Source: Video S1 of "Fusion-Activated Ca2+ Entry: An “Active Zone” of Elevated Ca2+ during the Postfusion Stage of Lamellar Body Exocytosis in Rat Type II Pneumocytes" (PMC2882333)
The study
The authors isolate alveolar type II cells from rat lungs. These cells secrete surfactant from large vesicles called lamellar bodies, which fuse one by one with the plasma membrane over minutes. The authors image single fusion events together with cytoplasmic calcium.

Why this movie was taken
It covers the time window around one lamellar body fusion event in a living cell loaded with the calcium dye Fluo-4 (green, brighter when calcium rises) and stimulated with ATP (100 µM) and PMA (300 nM). Fusion was detected separately in simultaneous darkfield images, not shown here. Single panel. The first image of the sequence was subtracted from all others and is not shown, so green means brighter than at the start and black means no gain. The signal is noisy, and photobleaching lowers fluorescence over time. The video is described as 9 s long (30 frames in the file); no clock or scale bar is visible in the frames checked.

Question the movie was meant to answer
Does cytoplasmic calcium change around the time a single lamellar body fuses, and if so, where and when?

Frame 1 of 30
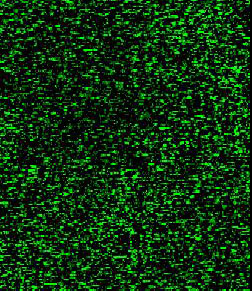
The alveolar type II cell is the lung's surfactant factory, packing lipid and surfactant proteins into lamellar bodies, vesicles about a micrometre or more across. In this cell type, ATP is known to act on P2Y2 receptors, producing IP3, which releases calcium from the endoplasmic reticulum, and diacylglycerol, which activates protein kinase C; PMA drives that kinase directly. Together they promote lamellar body fusion, but fusions continue one by one for minutes, often after the initial calcium peak has decayed. Fused vesicles also empty slowly, because surfactant is poorly soluble and must squeeze through a fusion pore. The experiment therefore asks whether a single fusion is accompanied by its own calcium change, and whether that change precedes fusion, as a trigger would, or follows it, perhaps serving a later step such as pore opening or release.

At this moment the cytoplasm shows no organised calcium gain: Fluo-4 differs from the reference image only as scattered speckle across the field, including the close-up region, with no coherent focus or spreading front. This is a baseline for change, not evidence of resting calcium, since subtraction hides any level ATP had already raised. Neither the cell's outline nor the fusing vesicle can be identified.

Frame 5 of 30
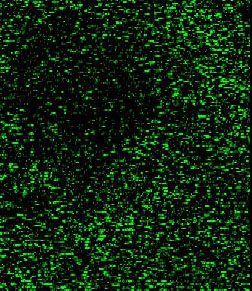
The dye-loaded cytoplasm is losing Fluo-4 signal rather than gaining it, so no fusion-linked calcium rise has appeared over this interval, roughly a second. The positive speckle thins by about half across a broad, soft-edged area occupying one side of the view. The rest of the cytoplasm also declines, but only by about a tenth to a fifth, so the loss is general and deepest in that area. It probably marks a dye-rich part of the cell body, which the first note could not place, although its border is still too vague to trace as a membrane.

Photobleaching is the simplest cause, since only regions containing dye can bleach and the richest would lose most. Calcium falling after the ATP peak, as SERCA and plasma membrane pumps clear it, could contribute, and one dye cannot separate the two. No compact focus persists from frame to frame, so there is no sign yet of a local calcium trigger. A small rise could still be masked by the bleaching and noise.

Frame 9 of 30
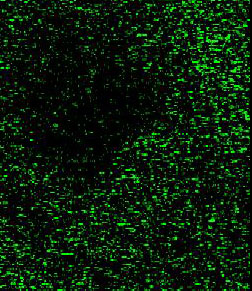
The cell's Fluo-4 signal keeps falling, and still no local calcium rise stands out against that decline. Over this further second or so, the broad deficit deepens steadily and fills in. Its margin toward the rest of the cytoplasm becomes easier to follow, which strengthens the earlier idea that it marks a dye-rich part of the cell body, though not necessarily a membrane edge. The cytoplasm outside it continues its weaker decline. A smooth loss across the whole area fits bleaching, slow calcium clearance after the ATP response, or both. Neither process needs a fusion event.

An area beyond the deficit keeps a denser positive signal, but it was already so in the first frame and has not gained since; its grains reshuffle between frames. It is therefore neither a new focus nor a travelling wave, and more likely a fixed offset from the reference image in a part that bleaches little. If fusion has already occurred, it has produced no calcium signal large enough to emerge here; its timing cannot be read from this channel.

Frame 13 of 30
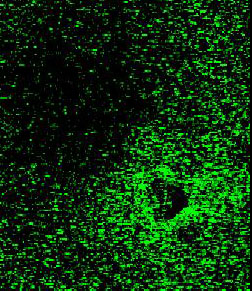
A local calcium rise has now started in the cytoplasm next to one rounded, dye-excluding structure, almost certainly the lamellar body whose fusion is being followed. The structure itself changes first: a crescent inside one side of its rim drops below the reference at frame 10, one or two frames before the broad calcium gain. A thin arc of Fluo-4 gain appears just outside that crescent and is clear at frame 11. By frame 12 the gain surrounds the vesicle, and by the current frame it reaches one to two vesicle widths into the cytoplasm. It is strongest near the rim and fades with distance, as expected if calcium enters or is released at the vesicle and then diffuses outward against buffers and pumps. The distant, dimming part of the cell has not visibly joined in, which argues against a global wave.

The crescent means that the vesicle probably swelled or shifted, displacing dye-filled cytoplasm. Displacement could account for the first thin arc but cannot explain the wide gain. If the change of shape or position accompanies fusion, calcium rose with it or within about 0.6 s after it; that link is a guess without the darkfield record. Calcium could come through channels in the fused vesicle membrane, or from nearby ER.

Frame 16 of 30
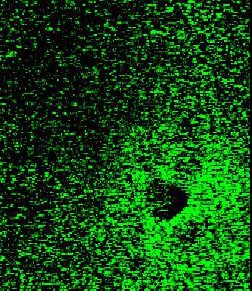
Calcium is still being supplied next to the lamellar body and is spreading farther into the cytoplasm. Fluo-4 stays strongest close to the rim for about a second while the zone widens to at least two vesicle widths, mainly away from the dimming region and along the lower flank. A single brief release would probably flatten as it diffused, so a sustained source at or near the vesicle fits better, although prolonged ER release remains possible. The uneven spread suggests that the source is off-centre or that organelles obstruct diffusion. A second patch beneath the vesicle gains less and may be another dye-poor organelle.

The dimming region has now reversed its decline. Its signal climbs in each of these frames and is nearly back to the reference level, so it looks only sparsely positive although it has recovered much of its earlier loss. Bleaching does not reverse this way, so calcium is probably arriving there, which overturns the earlier view that this region is uninvolved.

The crescent inside the vesicle's rim persists with little change in size, so the swelling or shift happened mainly at the onset. The lumen shows no calcium-dye gain.

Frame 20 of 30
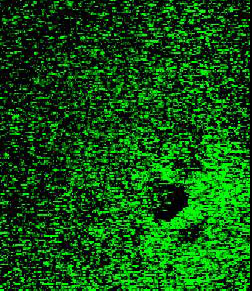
Calcium that arose beside the lamellar body is now spreading through much of the visible cytoplasm, and its local gradient is flattening. The formerly dimming region moves from its reference level to a clear gain over roughly a second, first nearer the vesicle and then farther out, with the most distant part still lagging. This strengthens the earlier suggestion that calcium was reaching it, since bleaching can only subtract. The half-rise arrives about 1.2–1.5 s later at roughly four vesicle widths than at the rim. The spread has no sharp front, and the gain above reference weakens with distance, which fits buffered diffusion. But the dimming region began well below reference, so its true rise is larger than it looks, and ER amplification of the spread remains possible.

Fluo-4 has thinned along the vesicle flank facing the dimming region, while the opposite and lower flanks stay strong. Supply has probably slowed, or now barely balances diffusion and pumping, but the display may hide changes in the brightest zone.

The deficit along the vesicle's inner edge persists, as a lasting change in shape or position would predict, and its lumen still shows no coherent dye gain. Less responsive patches nearby may be other dye-excluding organelles.

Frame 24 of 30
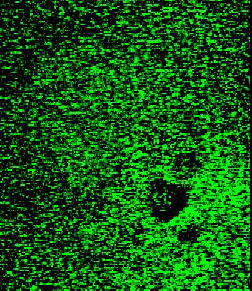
The calcium rise around the lamellar body is starting to subside while calcium continues to redistribute through the cell. Over roughly a second, the dense Fluo-4 gain beside and below the vesicle thins slightly, whereas the formerly dimming cytoplasm farther away fills in. The gradient therefore flattens from both ends. This strengthens the view that supply near the vesicle has slowed and diffusion and pumping now dominate, with bleaching perhaps adding to the local loss. A strip along the vesicle's lower flank remains strong, so some supply probably continues. The far side of the field still shows little gain.

The vesicle's deficit remains a crescent, deepest on the side facing the strongest gain and curving around the lower flank, beside a speckled centre with little net change. The crescent probably marks dye-filled cytoplasm pushed aside. Its one-sidedness fits a shift toward that side as well as uneven swelling, which could follow if surfactant hydrates after fusion. Two smaller low-gain patches, above and below the vesicle, are clearer, supporting their identity as dye-poor organelles, possibly unfused lamellar bodies.

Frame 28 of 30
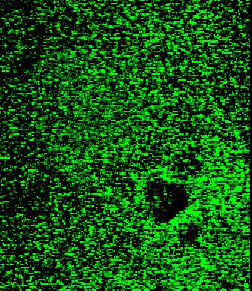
Calcium is now falling clearly around the lamellar body, while the distant cytoplasm has stopped filling in, so redistribution has largely given way to net loss. Fluo-4 gain drops by roughly a tenth beside and below the vesicle over this second or so, whereas the formerly dimming region holds a plateau. The cell has not returned to its starting level. Diffusion and pumping outweigh supply, and bleaching may contribute to the fall. The strip along the vesicle's lower flank persists, which fits a weak remaining source there, but a dye-rich pocket would also look brighter after subtraction, so the earlier inference of continued supply is less secure.

The vesicle keeps nearly the same outer outline, so its visible swelling or shift has largely stopped. Its lack of gain says little about luminal calcium, because Fluo-4 reports mainly from the cytosol.

Later work in these cells identified brief, fusion-activated calcium entry through P2X4 receptors on the lamellar body membrane, promoting pore expansion and surfactant release [PMC3792447, PMC7404078]. A source beside the vesicle under ATP fits that mechanism, but this movie cannot distinguish it from ER release.

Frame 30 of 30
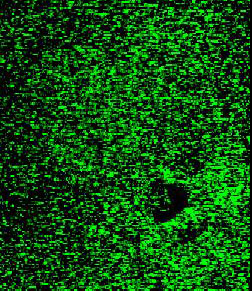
The cell's calcium signal is still declining, and the change over the last half second or so is small. Fluo-4 gain falls further beside the lamellar body and slightly across most of the field, as pumping, diffusion and perhaps bleaching continue to outweigh supply, but the spread-out elevation remains. The strip on the vesicle's lower flank is shorter and patchier, which gives continued supply there even less support.

The vesicle's deficit is still a crescent, deepest on the side facing the remaining strong gain, with speckle elsewhere. It never recovers after its appearance, so the displacement of dyed cytoplasm lasted at least six seconds.

Across the movie, calcium rose first at this vesicle, about 3 s in and within about 0.6 s of the vesicle's change in shape or position. It spread through much of the visible cytoplasm over the next few seconds and had not fully cleared by the end. No calcium rise was detected before that change, which fits a signal that accompanies or follows fusion rather than triggers it, but only the darkfield timing can establish that order.

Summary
Alveolar type II cells release surfactant by fusing lamellar bodies with the plasma membrane. In these cells ATP is known to raise calcium through P2Y2 receptors, and PMA activates protein kinase C. From 0 to about 2.4 s (frames 1–9), Fluo-4 fell across the cytoplasm, most in a broad dye-rich region, probably through bleaching, slow calcium clearance or both, with no local rise. At about 2.7 s (frame 10), a crescent inside the rim of one dye-excluding vesicle, presumably the fusing lamellar body, lost signal as the vesicle changed shape or position. By about 3.3 s (frame 12), calcium had risen all around that vesicle, and by 4.5 s (frame 16) it had spread about two vesicle widths while staying highest nearby, which suggests continued supply. The formerly dimming cytoplasm began recovering at about 3.9 s (frame 14) and rose well above the reference by 6.9 s (frame 24), as the gain beside the vesicle began to thin. From then to about 9 s (frame 30), the gain near the vesicle fell clearly and the distant gain held a plateau, as expected when diffusion and pumping outweigh supply; bleaching may add to the fall. Calcium remained broadly raised and the vesicle's deficit persisted.

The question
Yes, cytoplasmic calcium changes: it rises locally around one vesicle and then spreads through much of the visible cytoplasm. Frames 1–9 show no organised rise, frames 11–12 show its onset at the rim, frame 16 the strong gradient around the vesicle, and frames 24–30 the flatter, incompletely cleared elevation. The movie answers "where" clearly, and "when" only within its own clock, about 3 s after it starts. It does not show fusion itself, so the order relative to fusion needs the darkfield record. The vesicle's change in shape or position at frame 10 comes with, or up to about 0.6 s before, the calcium rise. If that change marks fusion, calcium accompanies or follows it, but bleaching and noise could hide a small earlier trigger. The movie cannot distinguish entry through the vesicle membrane from ER release; other work in these cells supports entry through P2X4 receptors on the lamellar body [PMC3792447].

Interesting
The vesicle's deficit forms a lasting crescent next to the strongest calcium gain, and it appears no later than the calcium rise. The vesicle may swell or shift as it fuses, displacing dyed cytoplasm. I am confident in the deficit but unsure of its cause. A calcium-insensitive cytosolic dye plus a lamellar body membrane marker would separate these possibilities.

Calcium reaches cytoplasm about four vesicle widths away with a lag of only 1–2 s. One fusion might therefore prime other lamellar bodies, a positive feedback already suggested for these cells [PMC7404078]. The spread is fairly secure; priming is a guess here. Comparing the timing and position of later fusions with and without extracellular calcium, or with a slow calcium buffer, would test it.

Two smaller patches near the vesicle gain little signal and show no calcium focus of their own. They may be unfused lamellar bodies, which would suggest that the source needs fusion rather than just a lamellar body. This is tentative, since their identity is unknown. A lamellar body marker, with calcium and fusion recorded together over many vesicles, would test it.

